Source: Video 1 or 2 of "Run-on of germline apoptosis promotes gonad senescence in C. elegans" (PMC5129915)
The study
The authors examine how the gonad of C. elegans hermaphrodites changes in later life, using microscopy of worms of different ages, and mutants and RNAi affecting germline cell death, to ask which processes lie behind age-related gonad pathology.

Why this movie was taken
It is part of the description of terminal oocytes (the un-ovulated oocyte closest to the spermatheca) in old worms. A 9-day-old hermaphrodite, kept at 20°C on E. coli OP50, is filmed live in one greyscale transmitted-light view, apparently Nomarski/DIC, with no fluorescent marker. The paper's usual mounting is a 2% agarose pad with levamisole as anaesthetic. Genotype is not stated for the movie, presumably wild type. Anterior is to the left. According to the caption, one or more smaller unfertilized oocytes lie distal (to the right) of the terminal oocyte, and remnants of the distal gonad arm lie above it. Frame interval and scale are not given.

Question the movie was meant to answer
How do the terminal oocyte and the gonad around it look and behave over time in an old hermaphrodite?

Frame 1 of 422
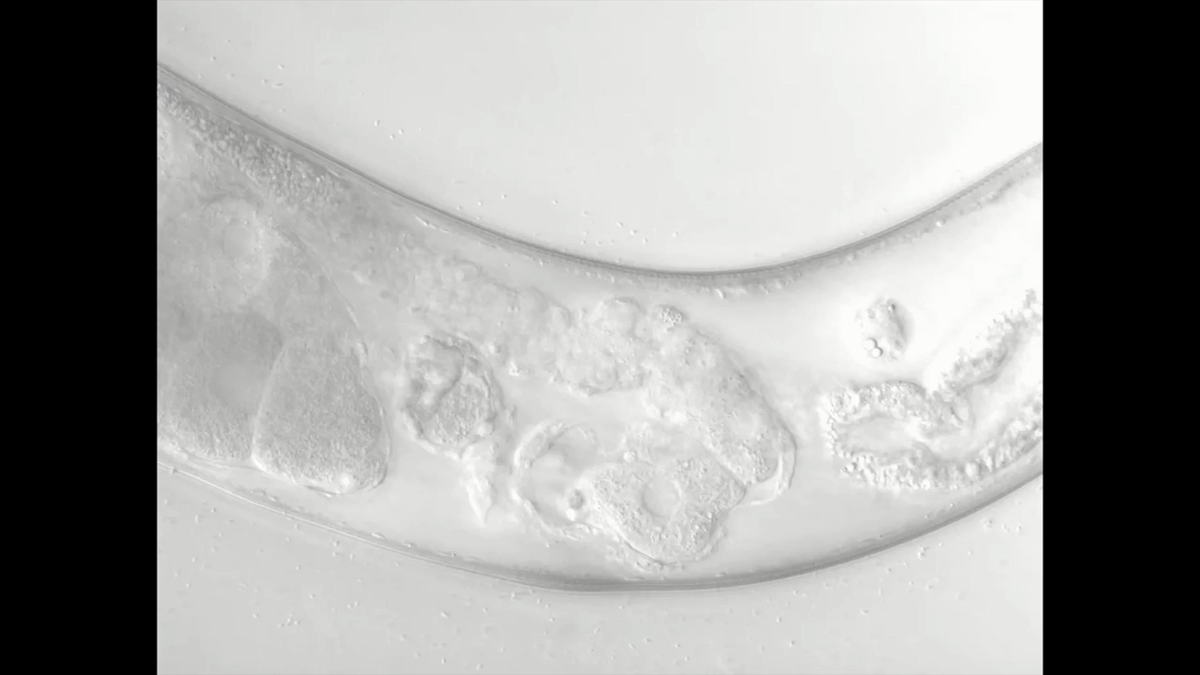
This is the reproductive tract of an old hermaphrodite, probably its posterior arm, since anterior is left and the more distal oocytes lie to the right. In a young worm, germ cells proliferate in the distal arm, enter meiosis and pass the bend, and many die by physiological apoptosis, which is thought to let survivors share their cytoplasm. Oocytes then enlarge in single file. Sperm-derived major sperm protein triggers maturation of the most proximal oocyte and contraction of the sheath, which pushes it into the spermatheca. A self-fertile hermaphrodite exhausts its sperm within days, so by day 9 ovulation has usually slowed greatly or stopped, and the movie asks how the stalled terminal oocyte and surrounding gonad behave.

Here the orderly arm has broken down. One granular oocyte retains a smooth, round nucleus, probably still in meiotic arrest; it is a candidate terminal oocyte, beside a hollow, thin-walled compartment. Above it, the distal arm survives as a shrunken, lumpy remnant without a regular row of germ nuclei. Large, finely granular masses at the anterior are probably in the uterus, where unfertilized oocytes can endoreduplicate. The intestine is a thin, granular strip in a wide, clear body cavity, suggesting wider atrophy. Motion cannot yet be judged.

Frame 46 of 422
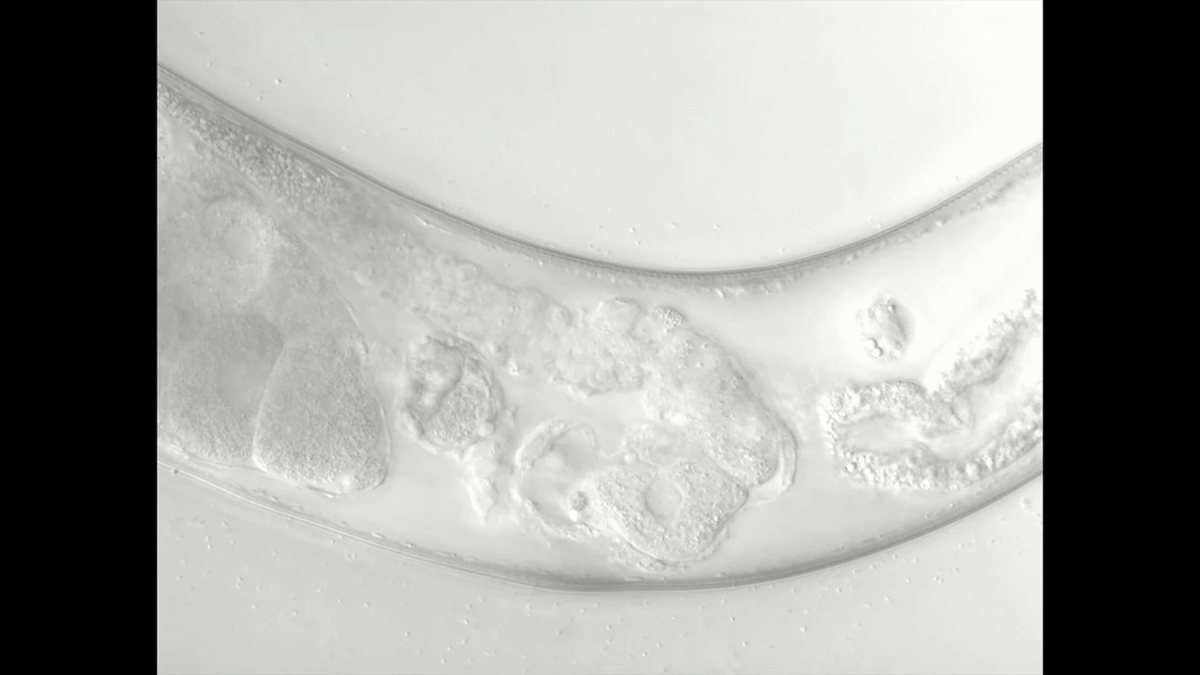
The terminal oocyte stays stalled, neither maturing nor moving toward the spermatheca, but it slowly changes shape. Its distal corner extends toward the granular cell on its distal side, probably one of the smaller unfertilized oocytes, and the hollowed flank below that corner fills out. The corner advances by roughly a seventh of a nuclear diameter, about half of it in the first ten frames, and the nucleus and granules drift distally with it before the cell settles. A movement that slows down like this looks like relaxation from a pull that ended before the recording began, rather than an active contraction.

The nucleus remains round, smooth and central, with no envelope breakdown. In young, sperm-bearing worms the envelope breaks down and the oocyte rounds up while the sheath contracts to expel it (PMC5148669). No such squeezing occurs here, consistent with lost sperm signalling, though levamisole or weakened sheath could contribute, and the unknown frame interval limits how much the calm means.

The distal remnant, the hollow compartment and the large uterine masses hold their form, so their breakdown is either finished or too slow to register.

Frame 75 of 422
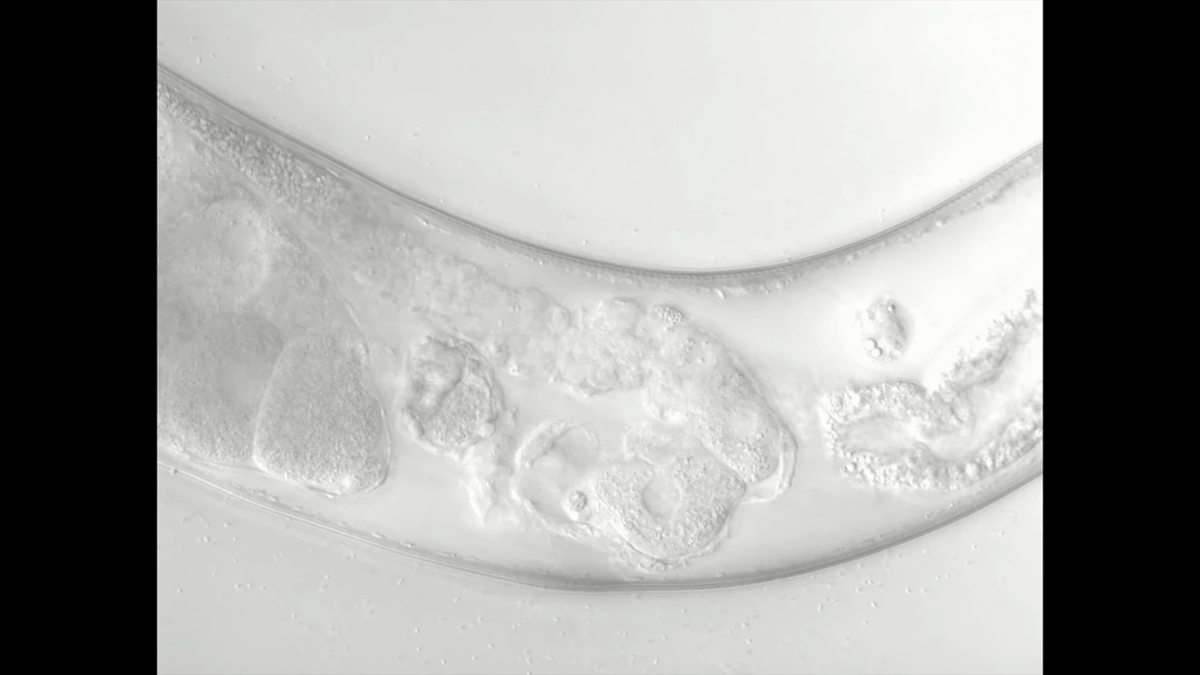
The terminal oocyte is pulled on for the first time in this recording. After a long rest, the cell shifts slightly distally for a few frames, so its proximal end draws back from the small granular body. About ten frames later it is tugged the other way: the distal corner moves proximally and dorsally within five or six frames, and the granules and nucleus move with it, by about an eighth of a nuclear diameter. The neighbouring granular cell follows slightly in the dorsal direction.

The nucleus becomes less evenly round as the cytoplasm shifts, but a clear nuclear region remains, so envelope breakdown cannot be claimed. The intestine and uterine masses do not move, so the force acts locally on the gonad and is not a movement of the whole body or a change of focus.

A brief pull that also shifts the adjoining cell is what residual contraction of the gonadal sheath would produce; contraction of the oocyte's own cortex is an alternative. It does not look like ovulation: no squeezing wave travels along the arm, the cell does not round up, and it leaves no compartment.

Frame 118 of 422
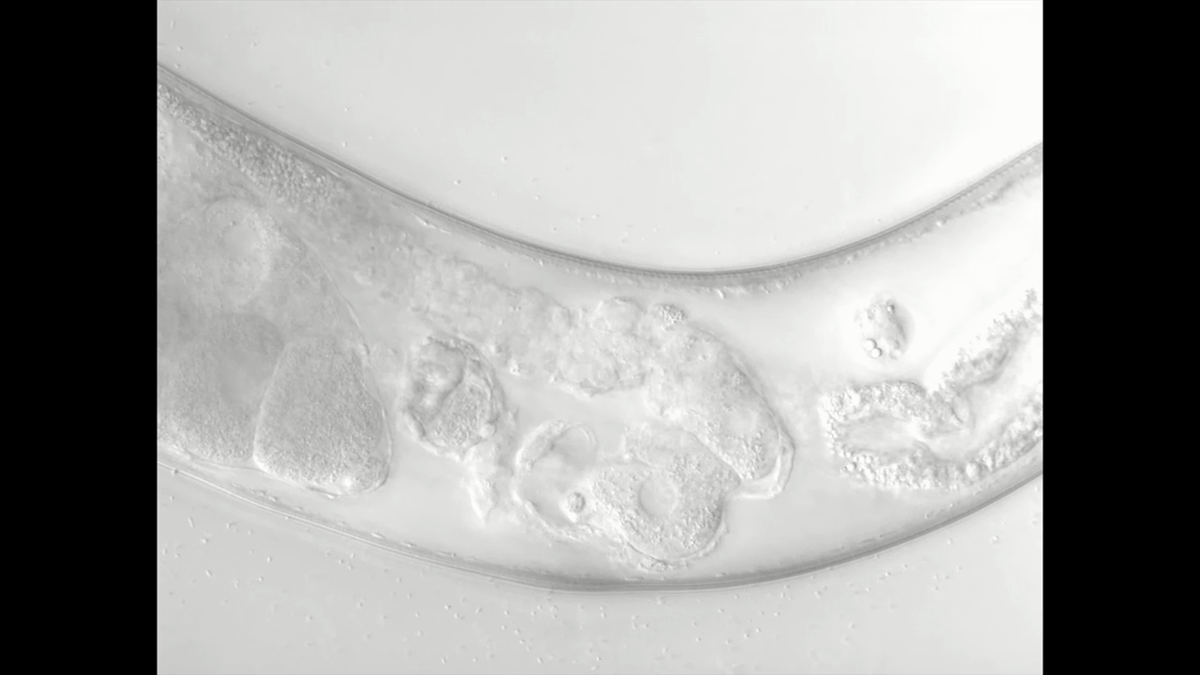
The terminal oocyte is tugged repeatedly, at both ends. First, a small pinch at its proximal end lifts the tip dorsally and draws the ventral flank proximally, then slowly eases. Next, the distal corner is pulled proximally over a few frames, hollowing the flank below it, and is partly released. Finally, in the last five or six frames, comes the strongest pull so far: the corner moves proximally and dorsally by about a fifth of a nuclear diameter, its point blunts, and a gap opens beside the membranous flap. The neighbouring granular cell and the flap move the same way in this last pull, and the nucleus is carried proximally.

Because two cells and the flap are drawn together, shortening of residual sheath around them is a better guess than contraction of the oocyte's own cortex alone, although no sheath cell is resolved. The quick pull, partial release and second pull look spasmodic rather than like an ordered wave.

The nucleus is round and clearly bounded through most of this, so its earlier distortion was mechanical and not a step toward maturation or collapse. The intestine, most of the distal remnant and the uterine masses stay still, so the activity is local.

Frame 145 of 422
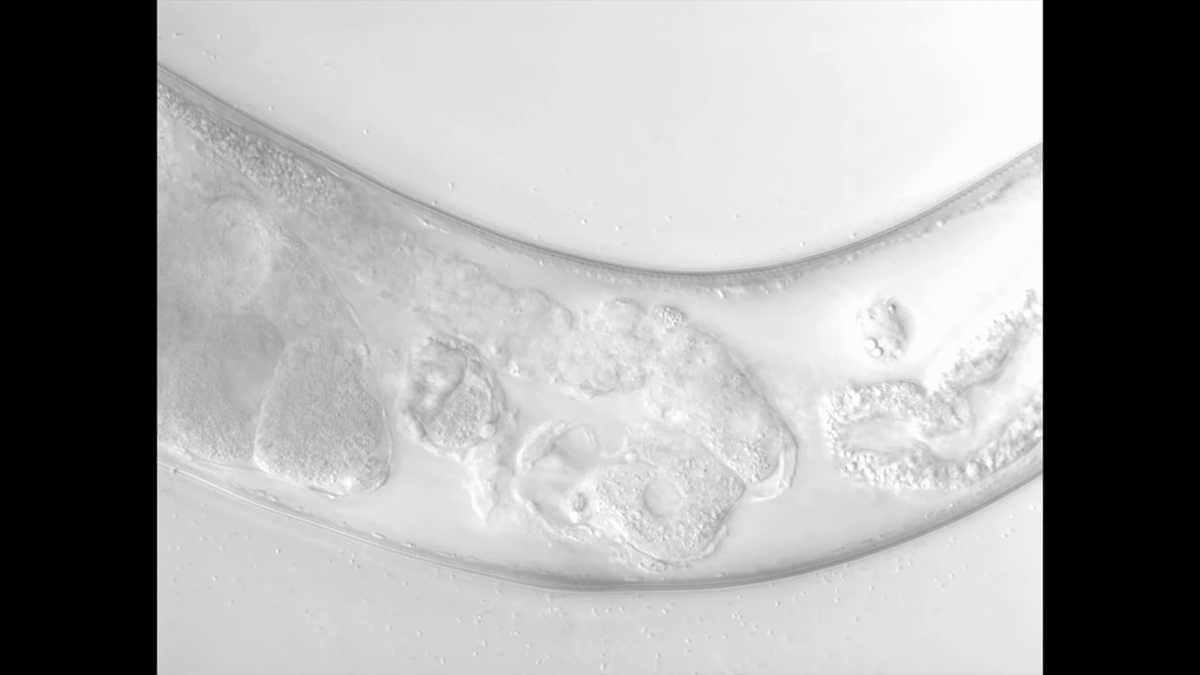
The terminal oocyte recovers from the last tug, slowly. Its distal corner re-extends toward the flap and the neighbouring granular cell, fastest in the first ten frames and then at a declining pace, until it is pointed again and the hollowed flank below it has filled out. The corner regains essentially all of the distance it lost. The pull took about six frames and the recovery more than twenty, without a second blunting.

Fast shortening followed by slow, decelerating recovery is what a brief contraction and passive relaxation would give, whether the contractile element is residual sheath or the oocyte's cortex. Because the corner returns to the same contact, it was stretched or pushed back but never released from its attachment. The nucleus and granules drift distally with the corner and the proximal end draws back a little from the small granular body, so the whole cell slides slightly along the arm. The neighbouring cell settles back with it.

The pull achieved nothing reproductively: the nucleus stays round and bounded, and the oocyte makes no progress toward ovulation. The uterine masses and most of the distal remnant are unchanged.

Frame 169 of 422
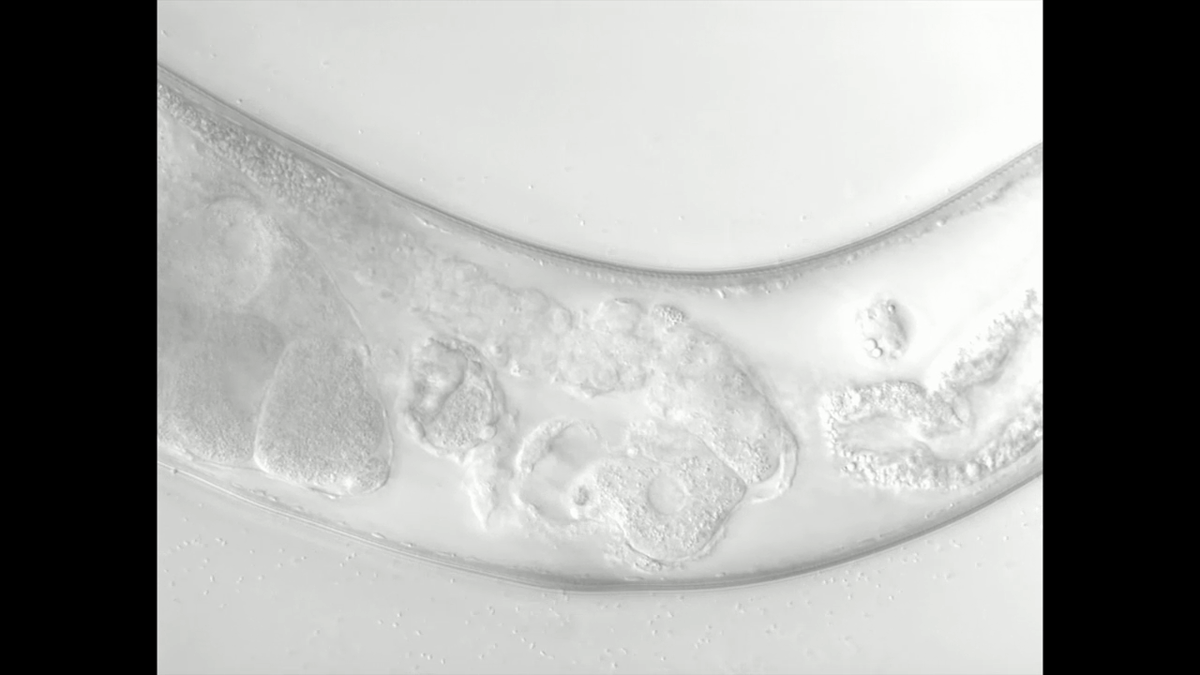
The terminal oocyte is now worked at its proximal end while its distal corner rests. Twice, about a dozen frames apart, its proximal tip is lifted dorsally and its ventral flank is drawn proximally within a few frames, so a notch forms in the flank behind the small granular body. The first pinch partly eases; the second is still held at the end, and the proximal lobe looks broader against the small body. The hollow compartment's wall moves slightly in the same episodes.

The same pattern of tip lifting and flank drawing occurred once before, so force is applied at this end as well as at the distal corner. Residual sheath, or contractile tissue at the entrance to the spermatheca, which should lie near here, could pinch the cell in this way; neither is resolved. The distal corner keeps its point and its contact with the neighbouring cell, so the two ends can be deformed independently.

The nucleus stays round and bounded, with no sign of maturation or breakdown. The intestine, distal remnant and uterine masses show no clear change.

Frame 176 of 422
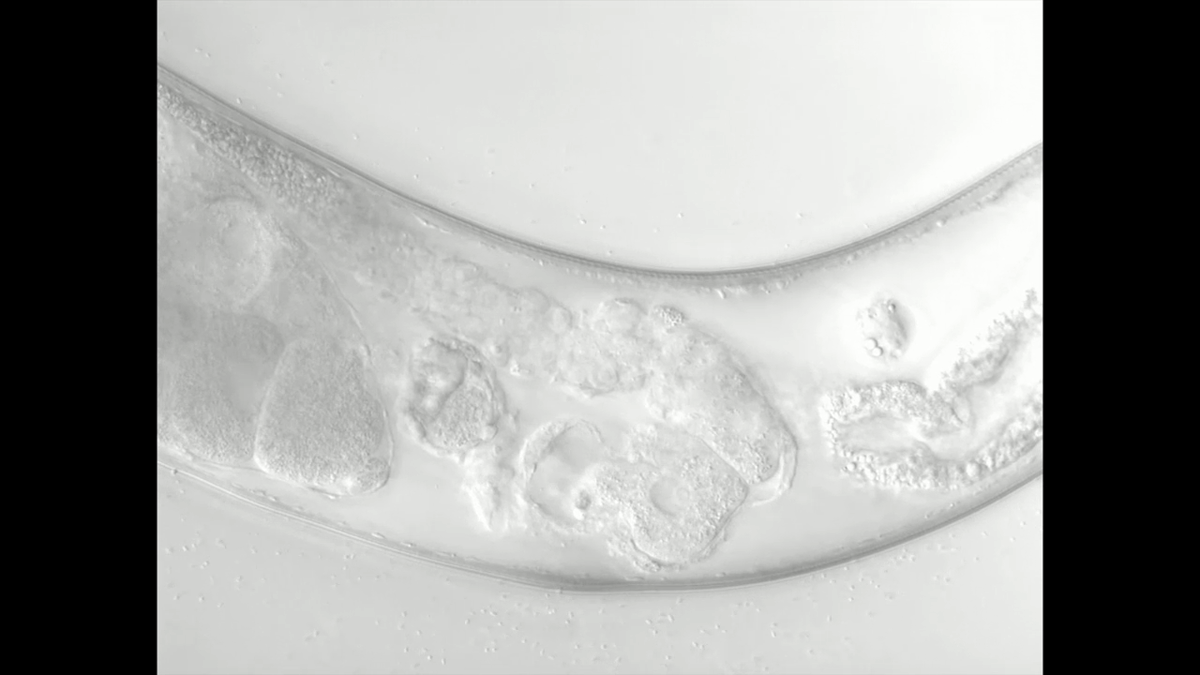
The terminal oocyte is driven distally, away from the spermatheca. Within about five frames its proximal half and nucleus shift toward the distal end by about a sixth of a nuclear diameter, while its distal corner moves only about half as far and stays pressed against the neighbouring cell and the flap. The cell is therefore compressed along the arm. The notch in its ventral flank, formed by the last pinch, remains deep, so squeezing at the proximal end probably displaced the cytoplasm the wrong way for ovulation. The neighbouring cell does not move, which makes a pull from the distal side unlikely.

The nuclear outline softens and a faint ring becomes visible inside it, on its distal side. Granules throughout the cell change at the same time while the intestine and uterine masses stay unaltered, so the oocyte itself has probably rolled or shifted in depth. A smooth, granule-free nuclear region persists, so nothing here shows envelope breakdown. The ring could be a nucleolus, though it has no marker.

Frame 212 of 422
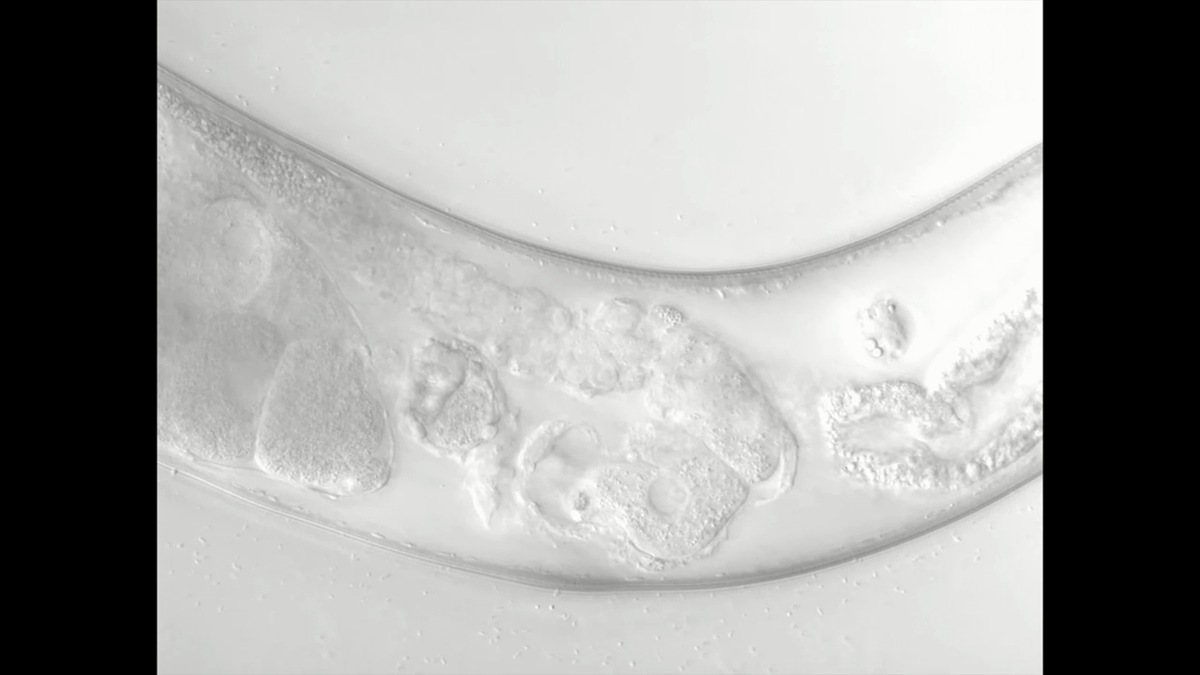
The squeeze on the terminal oocyte lets go, and then the cell rests. In the first six or seven frames the proximal half and nucleus move back proximally, by most of the distance they had been pushed, while the ventral flank lifts away from the body wall. After that the cell is nearly still. The notch in its flank fills out gradually, leaving a broader, straighter outline, as expected if cytoplasm flows back once the constriction at the proximal end eases. The distal corner holds its contact throughout.

The nucleus is again round and sharply bounded, so its softened outline was displacement or a shift in depth and not the start of envelope breakdown. The faint ring inside it persists through much of the interval. It is probably a nucleolus; in young worms the nucleolus disappears in the most mature oocytes (PMC3388055), so a retained one would fit an oocyte that has stalled or is not fully mature, but unlabelled contrast cannot establish this. The distal remnant and uterine masses stay unchanged.

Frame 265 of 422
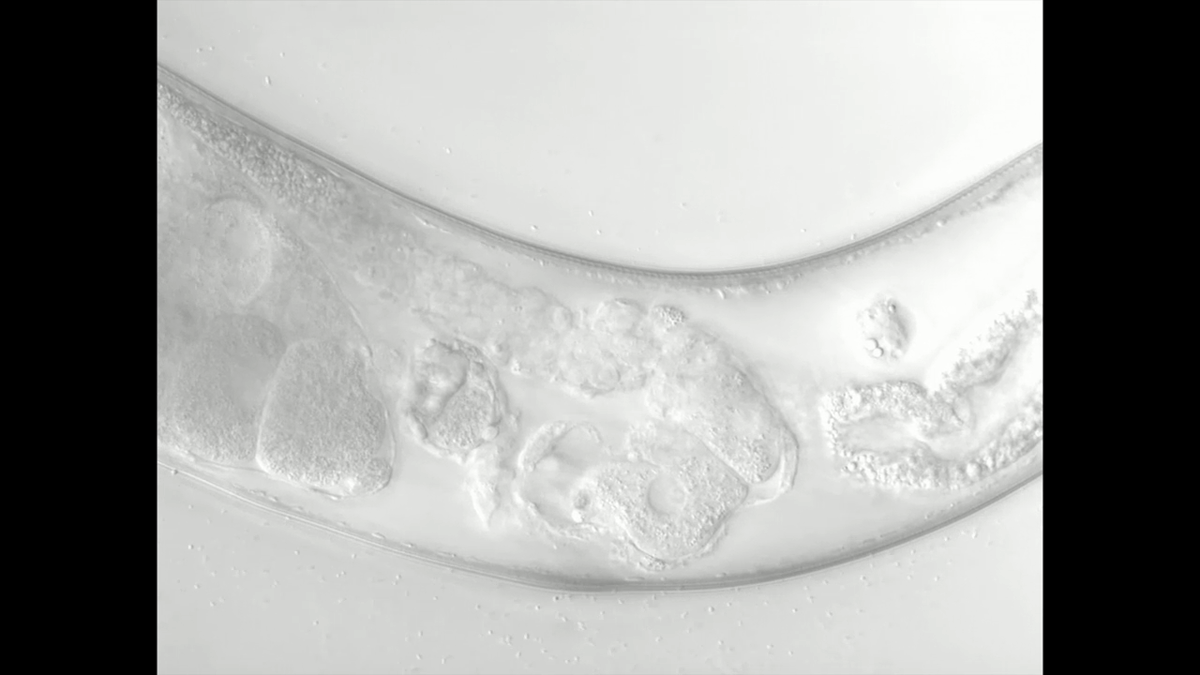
The gonad resumes its intermittent pulling on the terminal oocyte, again at both ends. The distal corner is drawn proximally and dorsally twice early in the interval, first weakly and then, about ten frames later, by about a tenth of a nuclear diameter; the second pull blunts the point and hollows the flank below it. A few frames afterwards the proximal tip is lifted dorsally and the ventral flank drawn proximally, re-forming the notch there. Both deformations then ease slowly, and by the end the corner is pointed once more and in contact with the neighbouring cell and flap.

The same two sites and the same directions recur, with quick onset and slow recovery, which fits short local contractions rather than progressive collapse or aimless flow of cytoplasm. Residual sheath is still the likeliest source, although it cannot be seen, and the proximal pinch could come from the spermathecal entrance.

The nucleus moves with the cell and keeps a round boundary, consistent with continued arrest. The distal remnant and uterine masses keep their form, and the oocyte makes no net progress out of the arm.

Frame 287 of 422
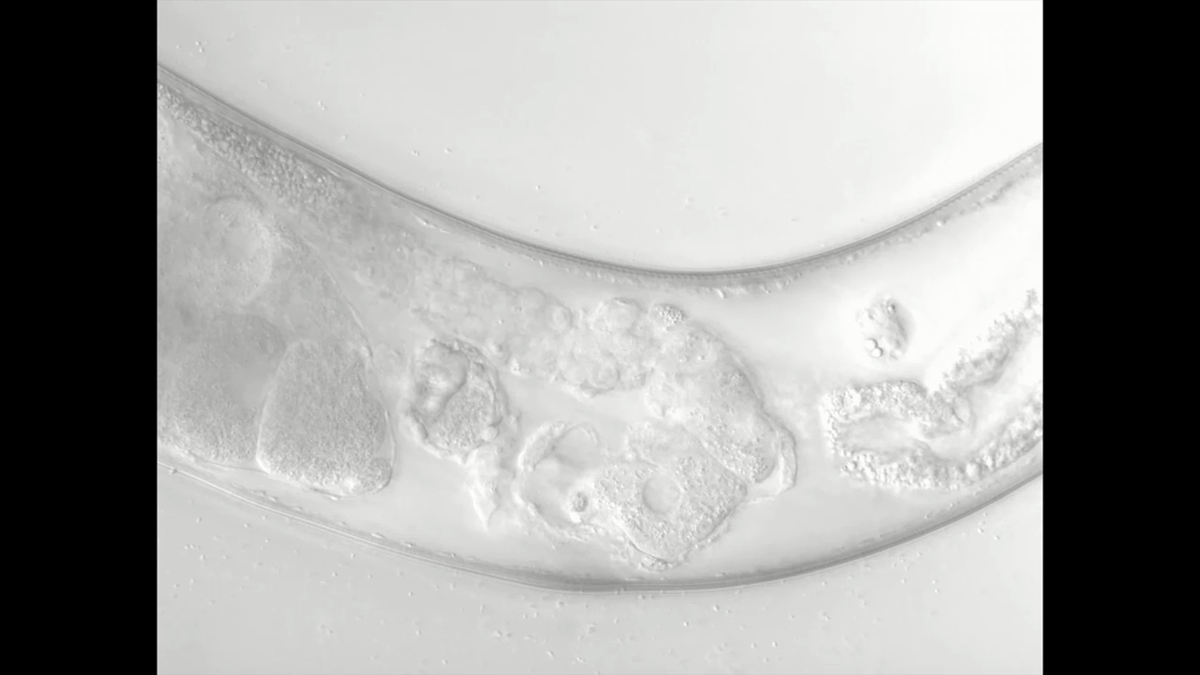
The gonad tugs twice, and the second tug deforms the gonad wall itself. Midway, the distal corner is drawn proximally and dorsally by about a tenth of a nuclear diameter, with the neighbouring granular cell and the flap following, as in earlier pulls. A few frames later, at the very end, a different deformation begins: the outer contour of the arm pinches inward near the flap, the neighbour's end is pushed ventrally and proximally toward the oocyte, and the border between the two cells becomes less distinct. The oocyte changes shape with them, its ventral bulge becoming more angular and its distal-ventral flank straighter.

An inward kink of the wall, with the cell beneath it displaced, is best explained by a local contraction of the sheath that encloses both cells. A cortical pull by the oocyte alone would not readily kink the outer wall, although no sheath cell is resolved. The intestine does not change, so this is not refocusing.

The nucleus stays round and bounded, so the pull neither triggers maturation nor ovulates the cell. The distal remnant and uterine masses hold their form.

